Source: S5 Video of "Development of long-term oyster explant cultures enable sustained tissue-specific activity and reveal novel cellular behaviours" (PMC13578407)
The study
The authors keep pieces of adult European flat oyster (Ostrea edulis) tissue in one basal medium (L-15 mixed with artificial seawater, 20 °C) and describe the explants and the cells that leave them.

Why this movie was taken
It is part of the live description of haemocytes, the oyster's circulating immune cells. It is a single-panel, phase-contrast view with no fluorescent marker or stain; the blue tone is not a label. In the paper, rounded adherent granulocyte-like haemocytes have a central nucleus and granules seen as large refractive inclusions among fine dark granules; other small round cells cannot be identified for certain. The tissue of origin is not stated. The methods give manual time-lapse at one image every 30 s for this type of imaging, but no clock is printed. The white scale bar has no printed length (50 µm in similar figure panels, unconfirmed here).

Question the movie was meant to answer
How do individual haemocytes and their visible contents behave over time in culture?

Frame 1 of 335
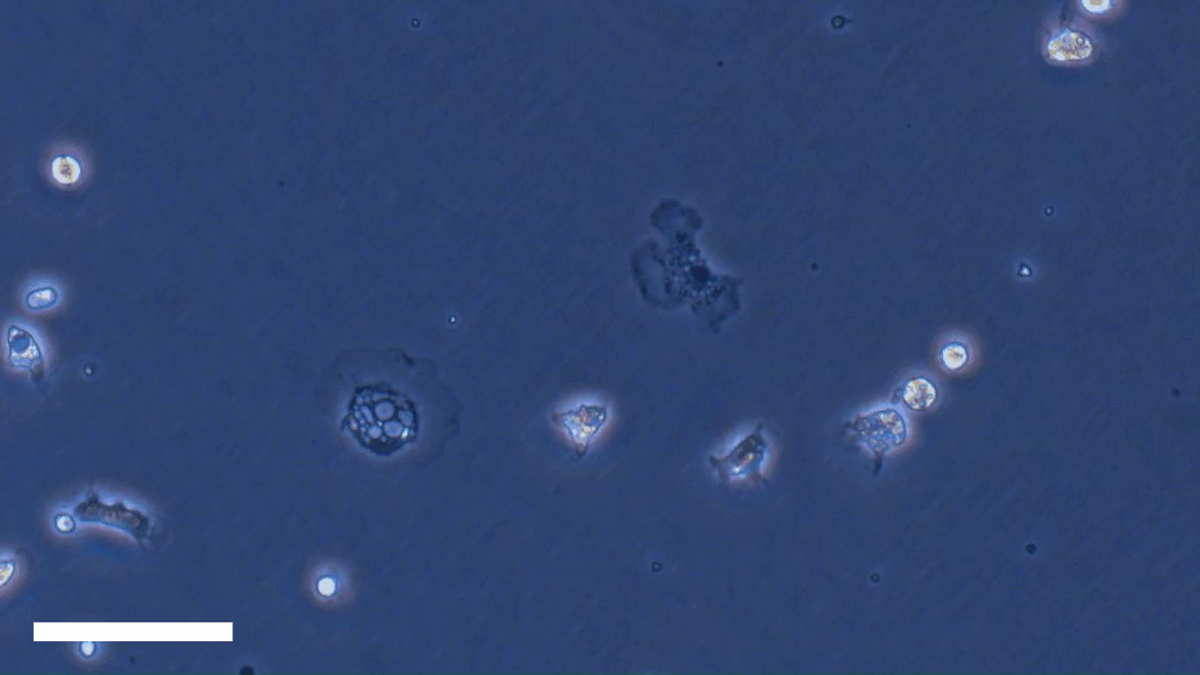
Haemocytes are the oyster's circulating immune cells: they crawl into tissue, engulf particles and digest them in lysosomes, and plug wounds by clumping. In bivalves generally, actin polymerising at the cell edge drives the spreading and crawling, while granules and vacuoles carry the digestive and defensive load. Here, separated from tissue and haemolymph flow, the cells have only the culture surface and a few neighbours to respond to, so the movie can test whether they adhere, move, meet, and keep or change their contents.

At the start they occupy several states of adhesion. Small round cells remain compact and refractile, so they are probably thick and weakly attached; their type is uncertain. Angular cells, including the two in the close-up, hold bright inclusions in a thick body and put out short, blunt or pointed projections, which suggests partial attachment. One cell has spread a broad, thin lamella around a body packed with clear vacuoles, possibly phagocytic or degenerative. Above the angular pair, the flattest cell has thin, separate lobes around a dark body, probably the nucleus, and scattered granules; it could be extremely well spread or failing. A few cells already touch. One frame cannot show which cells are motile or even alive.

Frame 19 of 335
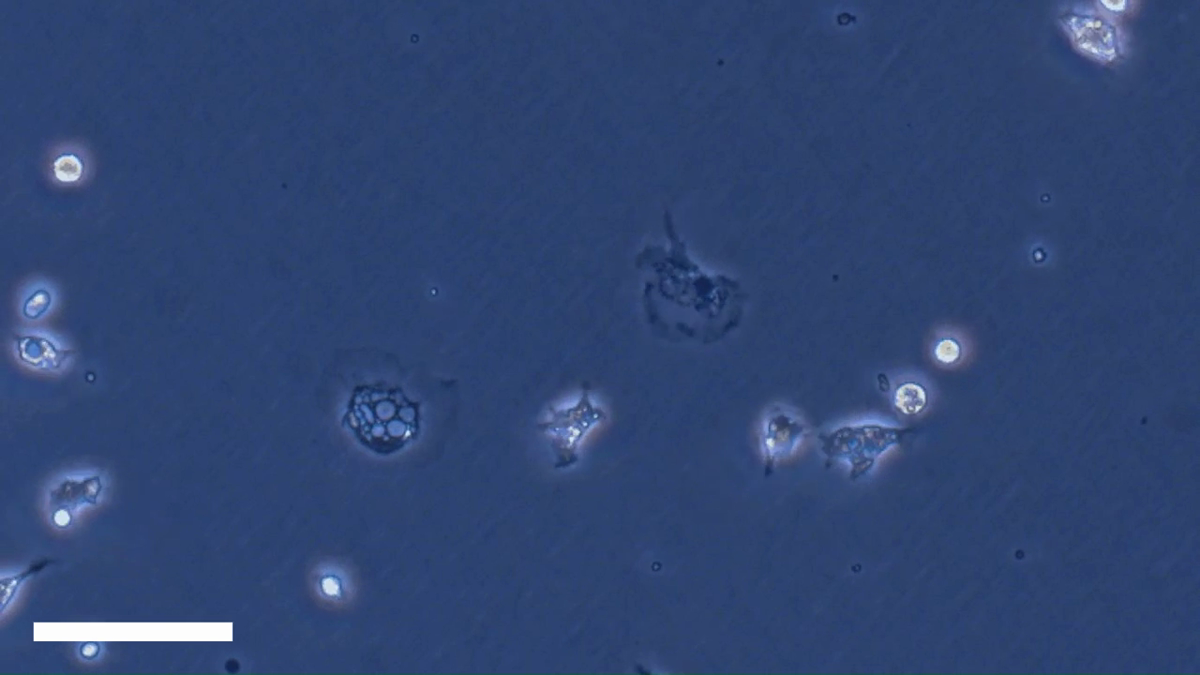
The haemocytes are alive and actively remodelling their adhesions, so the flattest cell was not simply failing. It draws in its side lobe and thins its upper lobe to a narrow tail, while a broad lamella fans out on the opposite side. That is front-rear polarisation, probably actin polymerising under the new front and myosin contraction pulling in the rear, although its dark body has barely moved.

The angular cell rounds up and crawls almost to its granular neighbour, which flattens and sends out pointed arms. One approach cannot separate attraction from chance. The curved cell retracts its far end and shortens toward the small round cell it touches.

The vacuolated cell keeps its position and the same vacuole pattern, so it is well anchored and its contents are stable for now. The round cells stay compact; beside one, a small body lengthens and then looks separate, either a shed bleb or a passing particle.

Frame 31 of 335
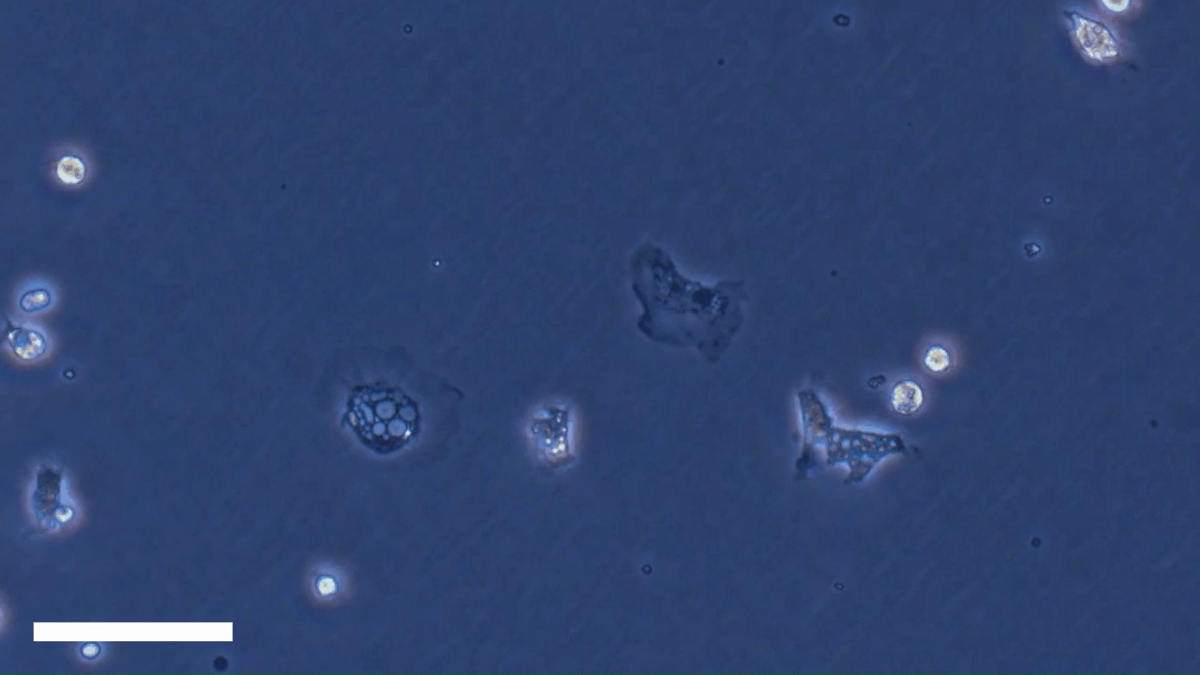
The approaching angular haemocyte has made contact with its granular neighbour and then flattened against it, changing from a compact body to a long sheet across its neighbour's end. Cell-cell adhesion followed by spreading could explain this, and in bivalves generally such contacts begin the clumps that plug wounds. Their bodies remain distinct, so nothing indicates fusion.

The flattest cell loses its narrow tail early, then broadens the lobe beside it into a lamella while keeping a thin sheet on the opposite side. Protrusion at both ends weakens the earlier reading of a settled front and rear: its polarity is labile. The central granular cell and one at the left edge pull in their arms and round up, probably by actomyosin contraction.

The curved cell elongates past its small round partner, which finally looks notched and less refractile. This may be early engulfment, but overlap or a shape change is equally possible. The vacuolated cell stays anchored, with its large vacuoles still recognisable.

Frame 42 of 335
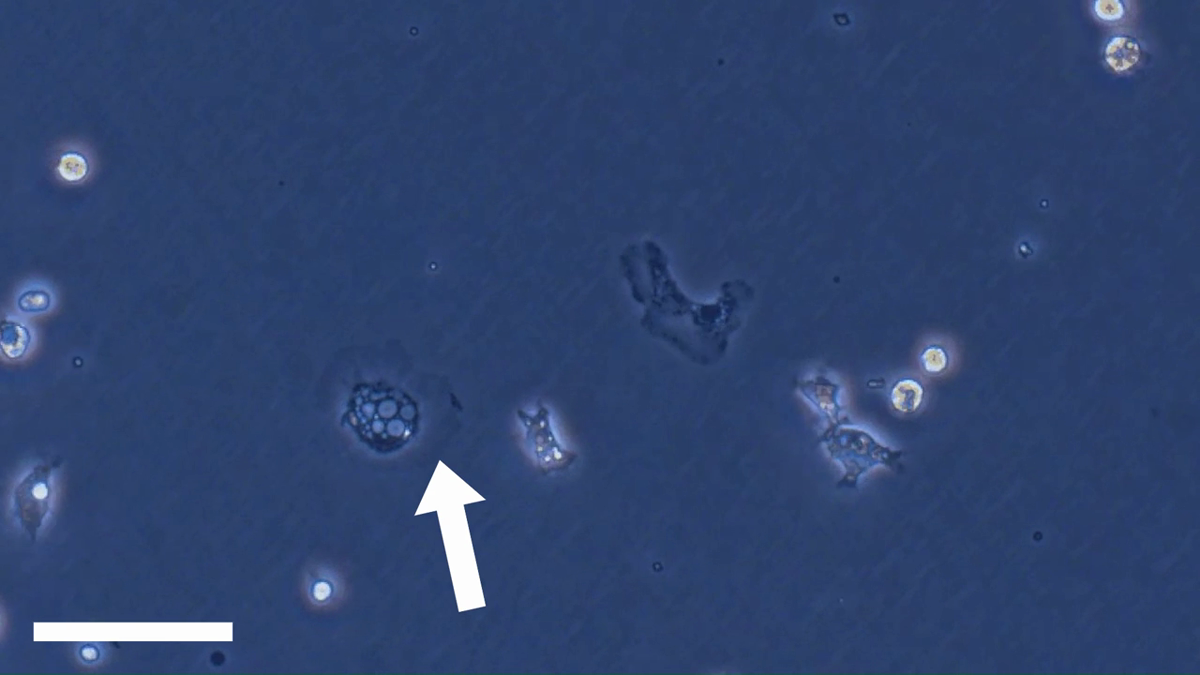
The haemocytes keep cycling between spreading and retraction, each on its own schedule. The central granular cell re-extends, stretching into a forked end and a broad foot, so its earlier rounding was reversible. The spindle-shaped cell at the upper right withdraws its pointed ends and becomes round and refractile, probably by actomyosin contraction as adhesions release. The flattest cell narrows into a crescent with separate lobes. With no clock printed, true speeds stay unknown.

The former approaching cell shortens and keeps only a narrow junction with its granular neighbour, so their broad contact was not a stable first step in clumping.

The curved cell becomes a spindle, with the small round body now inside its outline. That fits engulfment better than before, but the body is round and bright again, and it could be lying on top.

The vacuolated cell remains anchored, and one of its narrow vacuoles broadens, so even this packed cluster is slowly rearranging. The authors' arrow now points at its lamella, where a dark fold thickens at the edge, probably an actin ruffle rising from the thin sheet.

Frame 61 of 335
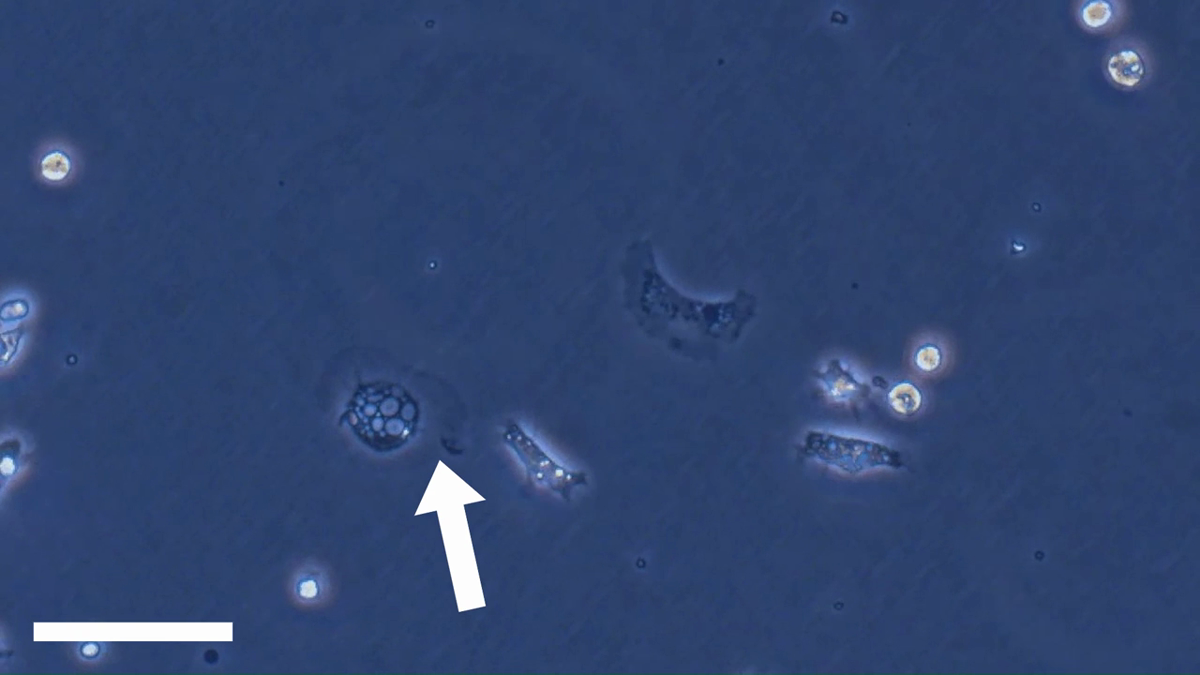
The vacuolated haemocyte curls its lamellar fold into a loop at the place the authors' arrow marks. The fold slides along the margin, outlines a clear space that is almost ringed mid-interval, then reopens into a dark crescent. In other cells, curling actin ruffles form macropinocytic cups this way, so the cell may be trying to take in medium; closure is not shown. The body and large vacuoles stay put.

The angular haemocyte and its granular neighbour now part completely: the narrow junction breaks early, and a clear gap remains. Their contact was therefore transient, not the start of a stable clump. The granular cell pulls in its arms and aligns into a bar, while the angular cell stays compact and spiky near the round pair. The central granular cell elongates, its bright inclusions strung along its length but not visibly lost.

The flattest cell merges its separate lobes into one granular crescent. Its smooth concave edge is probably held under actomyosin tension between adhesions at the two tips.

The spindle cell moves out of view with the bright round body still aboard, travelling farther than the drifting loose round cells. That supports attachment or engulfment, but cannot prove internalisation.

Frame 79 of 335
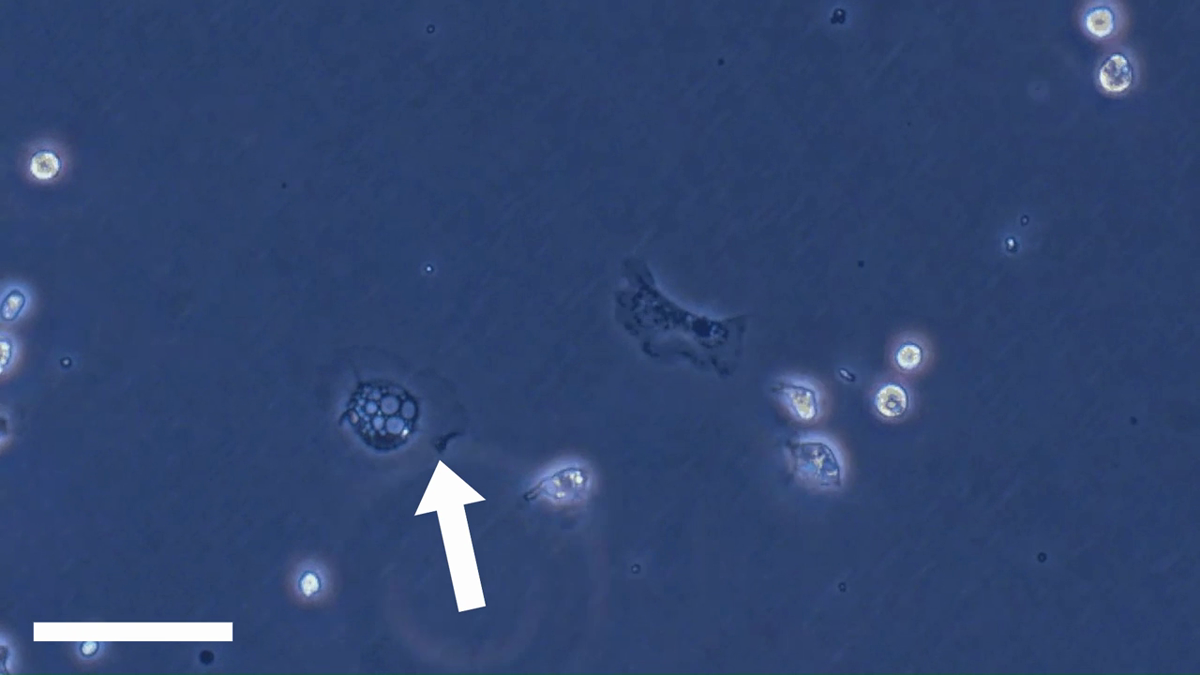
Two granular haemocytes now give up their stretched shapes, the neighbour first and the central cell later. Each draws in mainly from one end: the neighbour's body gathers toward the end facing the central cell, and the central cell's toward the end away from the vacuolated cell. Probably adhesions fail at one tip and actomyosin tension pulls the body toward the other. Both keep their bright inclusions and thin projections, so they are rounding up rather than detaching fully or emptying.

The vacuolated cell concentrates its lamellar fold at the end nearest the body. The fold darkens into an arm with a thick inner knob, and a small clear spot shows inside that knob early and again at the end, as if a narrower cup were forming there. Whether it is closed cannot be seen. Its vacuoles keep their places.

The angular cell becomes a brief spindle, then compacts and moves away from the round pair, farther than those cells drift, so it is probably crawling. It ends close to its former partner, but a gap remains. The small body beside it separates and turns freely, as a loose particle or shed fragment would.

The flattest cell extends its thin margin on the convex side, with dark folds there, probably lamellar protrusion with ruffling.

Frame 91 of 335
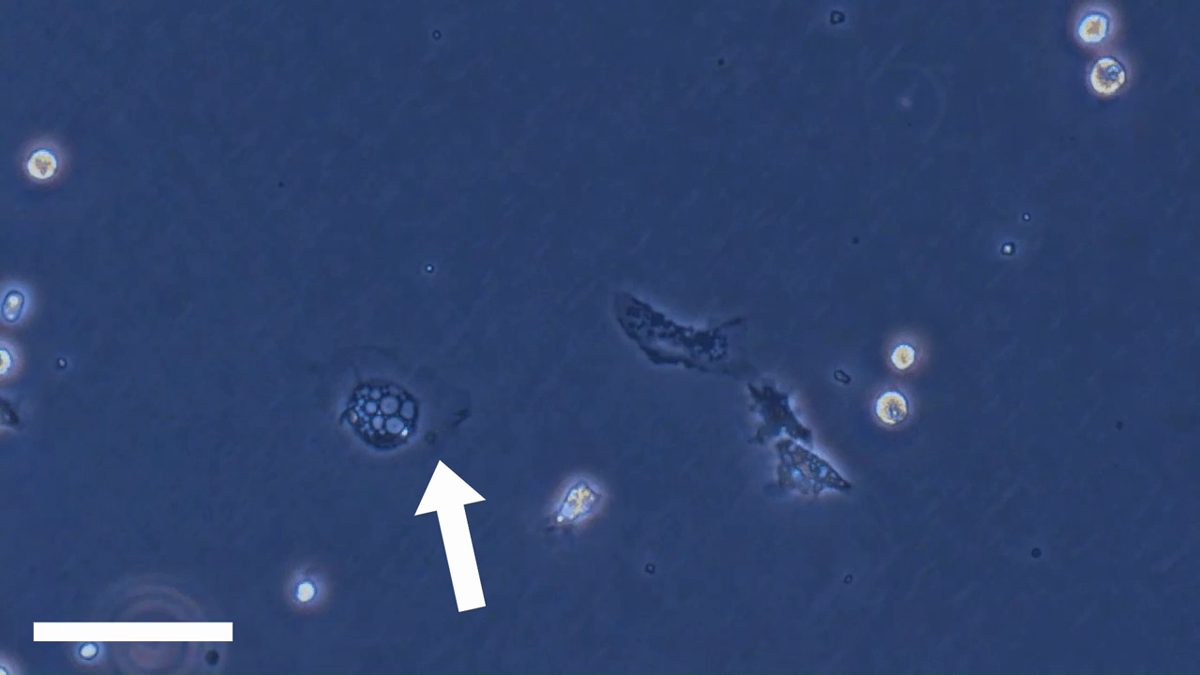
The vacuolated haemocyte probably completes a gulp of medium. The knob at the inner end of its fold separates early as a small faint ring, which then lies free in the lamella and edges toward the cell body, while the rest of the fold stays near the margin. A ring that leaves its ruffle and keeps its outline is what a newly sealed macropinosome would do; an engulfed particle remains possible.

The angular haemocyte and its granular neighbour meet again, so their earlier parting was not final. They touch first, while still thick and refractile, and flatten afterwards: the angular cell stretches into a dark, spiky sheet and the neighbour becomes a triangle. Contact may have promoted this spreading, but both cells have also spread on their own schedules. The border between them stays visible, and the neighbour's inclusions spread out across its flatter body rather than disappearing.

The flattest cell pulls in its upper lobe and narrows its convex margin, which darkens into a thick rim, probably a retracting or ruffling edge. It also extends a faint sheet toward the angular cell; whether the two touch is unclear, so a three-cell clump is not established. The central granular cell swings its long axis around but stays thick, probably by exchanging adhesions.

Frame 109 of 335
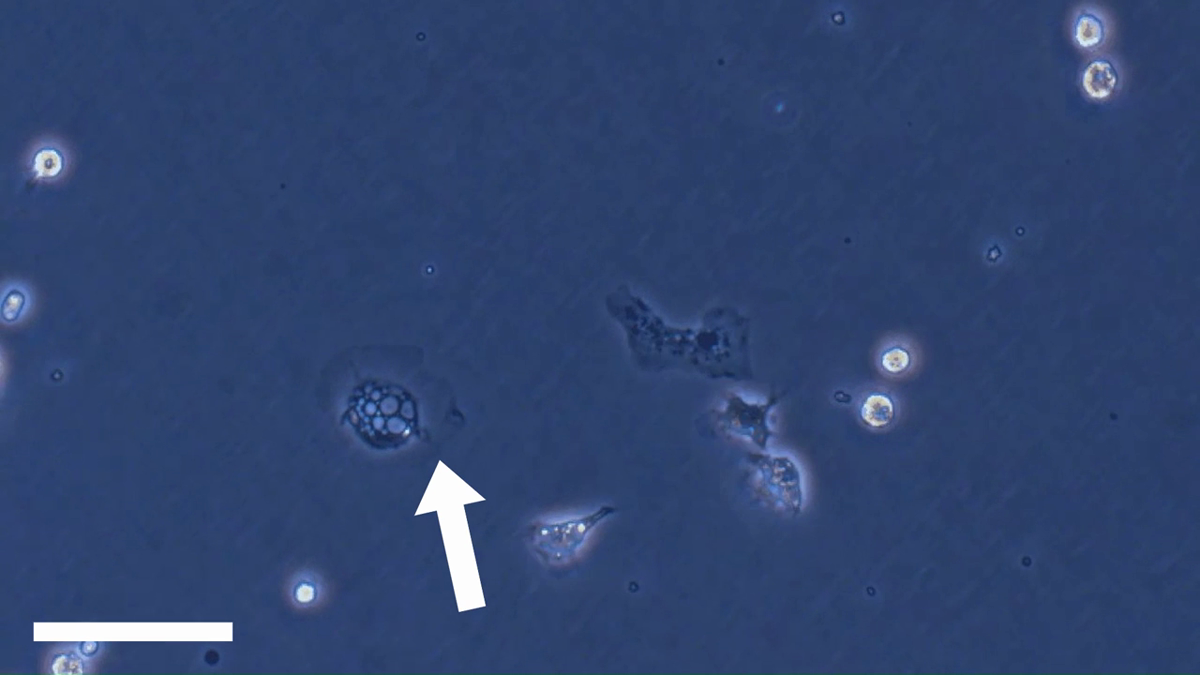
The vacuolated haemocyte carries its small ring inward until it touches the cell body, beside the bright inclusion at the edge of the vacuole cluster. The ring keeps its outline on the way and the fold it left stays at the margin, so the two now move independently. That favours a sealed macropinosome, probably moved by inward actin flow or microtubule motors, although neither is visible here.

The central granular haemocyte polarises: its compact body flattens into a broad end facing away from the angular pair, and the opposite end draws out into a narrow tail. The body advances broad end first, as expected if actin protrusion leads while a still-attached rear lags. Its bright inclusions spread through the flatter body, so they are carried along with no clear sign of release.

The angular cell and its neighbour reduce their broad junction to a narrow bridge, so this second meeting is not building a clump either. The neighbour keeps its pointed tip until late, then abruptly pulls it in, probably by adhesion failure under actomyosin tension.

The flattest cell replaces its thick convex rim with thin sheets, exposing a dark round body, probably the nucleus. It remains separate from the angular cell, which argues against a three-cell clump.

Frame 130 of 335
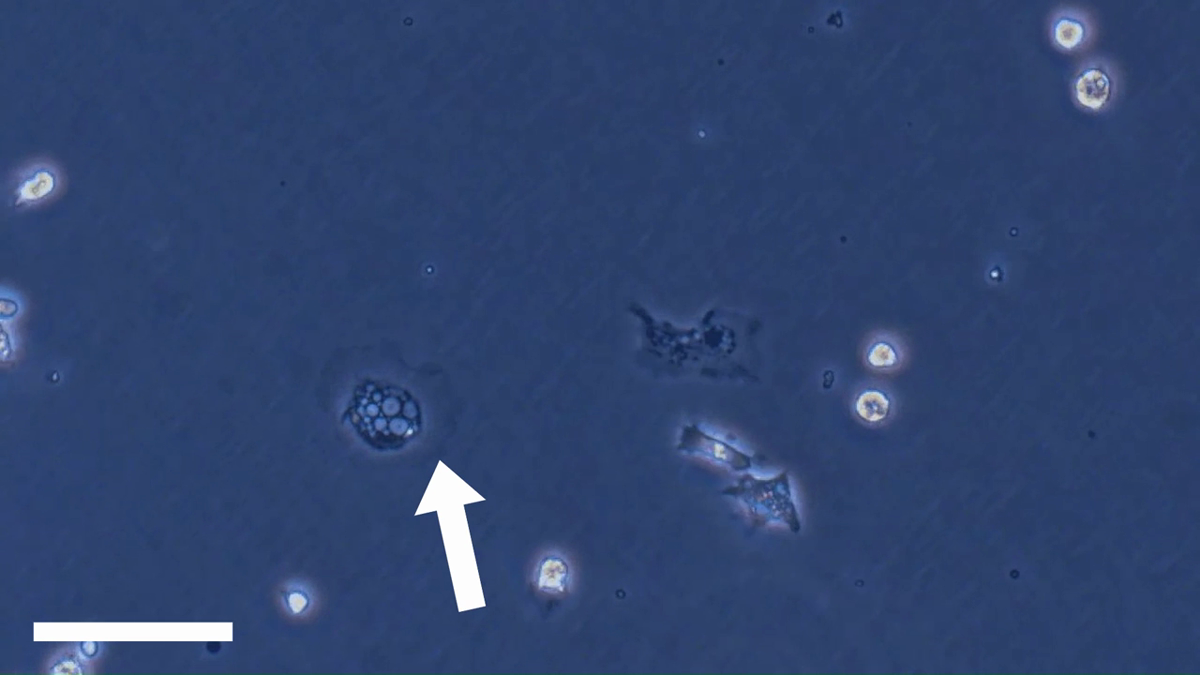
The vacuolated haemocyte packs its small ring into the vacuole cluster. Once against the body the ring becomes a bright-centred compartment, then loses its separate bulge and ends as a small clear body beside the bright inclusion. It stays distinct from the large vacuoles next to it, so docking is shown but fusion is not. The long-lived fold it came from fades away. This sequence suggests that at least some of the cell's clear compartments come from its own ruffling edge.

The central granular haemocyte completes a crawling step and then loses its polarity. Its tail snaps in early, probably as rear adhesions fail under actomyosin tension. The body elongates, shifts farther from the angular pair and finally rounds up, with bright inclusions still crowded inside.

The angular cell breaks its point contact with the neighbour, narrows to a spindle and extends a dark, thin end away from it. The neighbour later re-spreads into pointed corners. They finish almost tip to tip, but contact is unclear; repeated meetings still build no clump.

The flattest cell extends a pointed lobe toward the pair, then narrows its far lobe while dark folds develop along its margin. One compact cell near the left edge elongates and shifts, so at least some refractile cells are not inert.

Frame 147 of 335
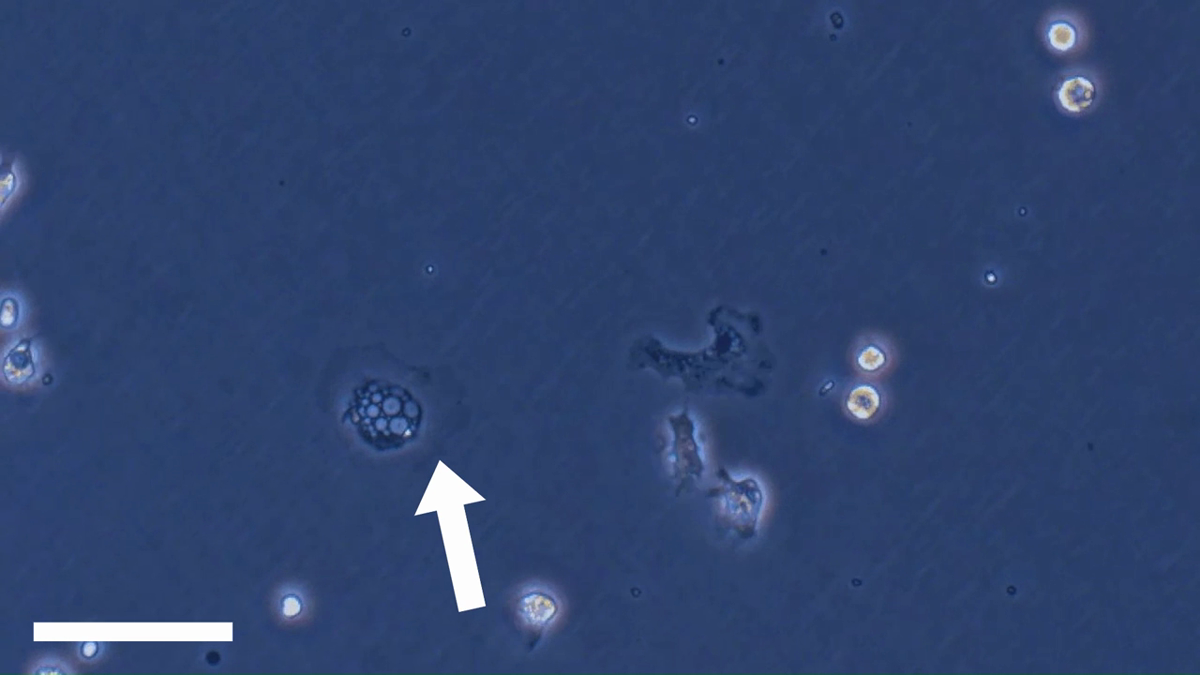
The angular haemocyte completes a turn away from its neighbour: the end facing the flattest cell broadens first, and the end toward the neighbour thins into a tail that is later withdrawn, leaving the cell a spindle. Front protrusion followed by rear adhesion release would explain this order. Its new tip nearly reaches the flattest cell, but contact is unclear. The neighbour pulls in its far corners and thickens, keeping its inclusions.

The flattest cell retracts its pointed lobe, spreads a thin sheet around the probable nucleus, then folds that margin while its concave edge deepens, so protrusion and probable contraction alternate within one cell.

The central granular cell shifts farther from the pair in the direction of a thin projection, probably a leading pseudopod, so its rounding was only a pause. One left-edge cell crawls out of view as another enters.

The vacuolated cell's edge fold briefly returns and fades, so its earlier loss was not permanent; its vacuoles remain unchanged.

